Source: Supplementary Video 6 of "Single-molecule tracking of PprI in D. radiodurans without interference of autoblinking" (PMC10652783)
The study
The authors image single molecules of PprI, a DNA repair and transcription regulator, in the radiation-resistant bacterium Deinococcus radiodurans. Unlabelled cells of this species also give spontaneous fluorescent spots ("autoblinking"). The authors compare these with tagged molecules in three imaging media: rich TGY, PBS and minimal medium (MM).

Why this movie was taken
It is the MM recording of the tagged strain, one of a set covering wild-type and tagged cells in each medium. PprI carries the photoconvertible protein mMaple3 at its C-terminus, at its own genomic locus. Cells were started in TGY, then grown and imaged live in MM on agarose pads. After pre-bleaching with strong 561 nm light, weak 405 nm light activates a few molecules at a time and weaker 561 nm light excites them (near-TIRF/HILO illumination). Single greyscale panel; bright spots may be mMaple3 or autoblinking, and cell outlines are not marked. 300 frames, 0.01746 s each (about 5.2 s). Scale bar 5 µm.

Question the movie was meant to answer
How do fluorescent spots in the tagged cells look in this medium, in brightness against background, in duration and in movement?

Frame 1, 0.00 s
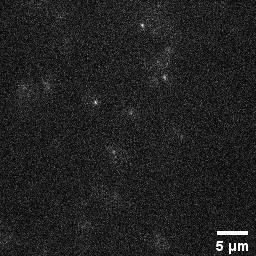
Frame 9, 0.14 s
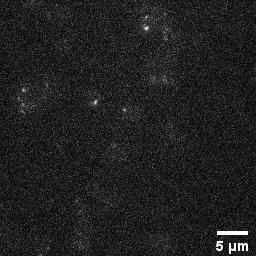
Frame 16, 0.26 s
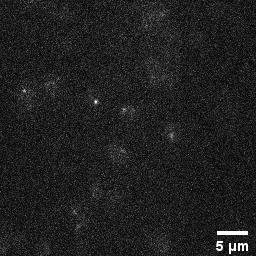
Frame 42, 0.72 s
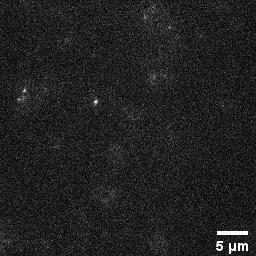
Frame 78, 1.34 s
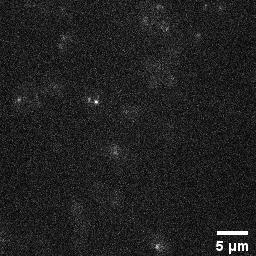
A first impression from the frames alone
One small zone keeps producing foci for the whole recording. In the sheets, foci fall in the same narrow strip at 0.14, 0.59, 0.72, 0.73, 0.89, 1.78, 1.94, 2.08, 2.23, 2.29, 2.44, 2.53, 2.67, 2.83, 2.85, 2.97, 3.42, 3.46, 4.31, 4.40 and 5.22 s. Many dark or diffuse exposures lie between them, and the foci vary from compact to two-lobed. A second site in these cells, about 1.5-2 µm away, is bright at 2.44 s and lights again at 3.26 s within roughly 0.1-0.2 µm. The notes treat these as separate short events, but together they suggest a lasting hotspot. Inference: this could be a shared envelope or septum rich in autoblinkers, a DNA locus or assembly that repeatedly captures PprI-mMaple3, a few blinking molecules, or simply the part of the cell in best focus.

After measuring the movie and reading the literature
Apparent hotspot is one steady dim dot
A spot in one bacterial cell that seemed to switch on again and again for five seconds is mainly one dim dot that stays lit and flickers through camera noise; once it is removed, the brief flashes around it are no more clustered than the cell's glow predicts.

The first reader noticed that one small part of a Deinococcus cell seems to keep lighting up through a five-second recording of tagged PprI. As an appearance this is right: foci above the background limit fall in a strip about 1 µm wide in 153-159 of 300 frames. Drift and repeated frames do not cause it.

The decisive test goes against a zone that keeps producing foci. At its core is one dim, nearly diffraction-limited dot. It stays in place, and no ten-frame window falls to control level (0 of 291; 4 of 296 five-frame windows do). It is the only always-on site among 16 candidates in this movie, and none was found in five others. A static image with noise produces 123-129 "active" frames by itself. Once the dot is subtracted, 4 of 48 events fall on it and 24 of 36 left-lobe events fall in the strip, neither more than glow predicts (p=0.54 and 0.31). This meets the reader's own refutation condition. Earlier enrichment figures, including mine, were inflated because flashes on a lit dot pass a fixed threshold more easily. A weak excess against plain cell area remains (p=0.045).

Some flashes are real: 64 frames exceed ten noise units where noise gives 1-4. Two bursts of about 16 frames lie about 0.7 µm below the dot, at nearly one place, 0.4 s apart. Two-lobed shapes are the dot and that source together. The reader's second site relights within about 0.03 µm. Blinking of single mMaple3 molecules would explain these; that is inference.

What the dot is remains untested. It is about 0.3 times as bright as one long-lived molecule nearby. It may be a body that outlived pre-bleaching, or dim emitters replacing one another. No membrane or nucleoid image exists for this field, so septum and DNA readings cannot be tested. The untagged MM field has at most six active frames per zone, which speaks against autoblinking alone, but it is one field.

The paper does not discuss this site. It plots compact immobile clusters (Figs 4A, 5B, 7A) and excludes cells with unbleached spots. Its supplementary figures could not be displayed. The nearest published result I opened reports septal autoblinking clusters and second-long hotspots in unlabelled Deinococcus. What is left is one dot in one cell, and a caution: a dim steady dot can pass for a recurring hotspot.

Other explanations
1. Envelope or septum site rich in autoblinkers. About 10% as sole cause. For: septal autoblinking clusters and hotspots lasting over 1 s are known in this species, and the glow forms an elongated ridge here. Against: untagged MM cells show at most 6 active frames per zone and 0 of 9 candidate always-on sites, though that is one field; bursts of about 16 frames against an autoblinking mean of 1.41. Septum position untested: no membrane image.

2. DNA locus or assembly repeatedly capturing PprI. About 5%. For: activity is much higher in tagged cells; PprI has an immobile fraction. Against: no significant event excess over glow once the dot is removed (24 of 36, p=0.31). Nucleoid position untested.

3. One or a few blinking molecules explain everything. About 7%. For: B recurs within about 0.15 µm after a 23-frame gap; the second site relights within about 0.03 µm; related proteins reactivate. Against: A does not go dark over 10 frames. Likely for B and the second site only.

4. Best-focused or brightest part of the cell. About 2% for the dot: glow without it gives 1 active frame, not 156. For the remaining flashes, however, brightness or focus is an adequate explanation.

5. Drift, compression or repeated frames. Under 1%.

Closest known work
Nearest: PMC6145920 (Floc'h 2018, opened). Same: autoblinking clusters in septa of D. radiodurans and immobile 'hotspots' visible for over 1 s. Differs: unlabelled cells under high-autoblinking conditions; here one always-on dim dot in a tagged MM cell, with none in the untagged MM field.

PMC10652783 (source, opened). Same: clustered immobile localisations; exclusion of unbleached spots. Differs: no per-site time analysis.

PMC7536177 (passages opened). Same: repeated signals from one emitter make false clusters. Differs: PS-CFP2 and mEOS3.2 at membranes.

PMC6707255 and PMC10904395: search listing only, not opened.

Left as new: only the description of this one dot, and the check that it accounts for an apparent hotspot.

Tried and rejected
Drift, repeats, saturation, bleaching trend: nothing found. Glow alone for the dot: rejected. Every z>6.1 focus as a separate activation: rejected with two noise models. My own earlier reading that real flashes concentrate on the dot (15 of 35 z>10 events, 6% expected): withdrawn, since it disappears on subtraction (4 of 48). Off the dot, the strip holds 10 of 15 left-lobe z>10 events (52% expected, p=0.31). Uniqueness as a busy zone: rejected, it ranks third in its movie (158, 104, 86, 83 frames at z>8). Limits: display gain differs between movies, so z was scaled to background noise; one field per condition.

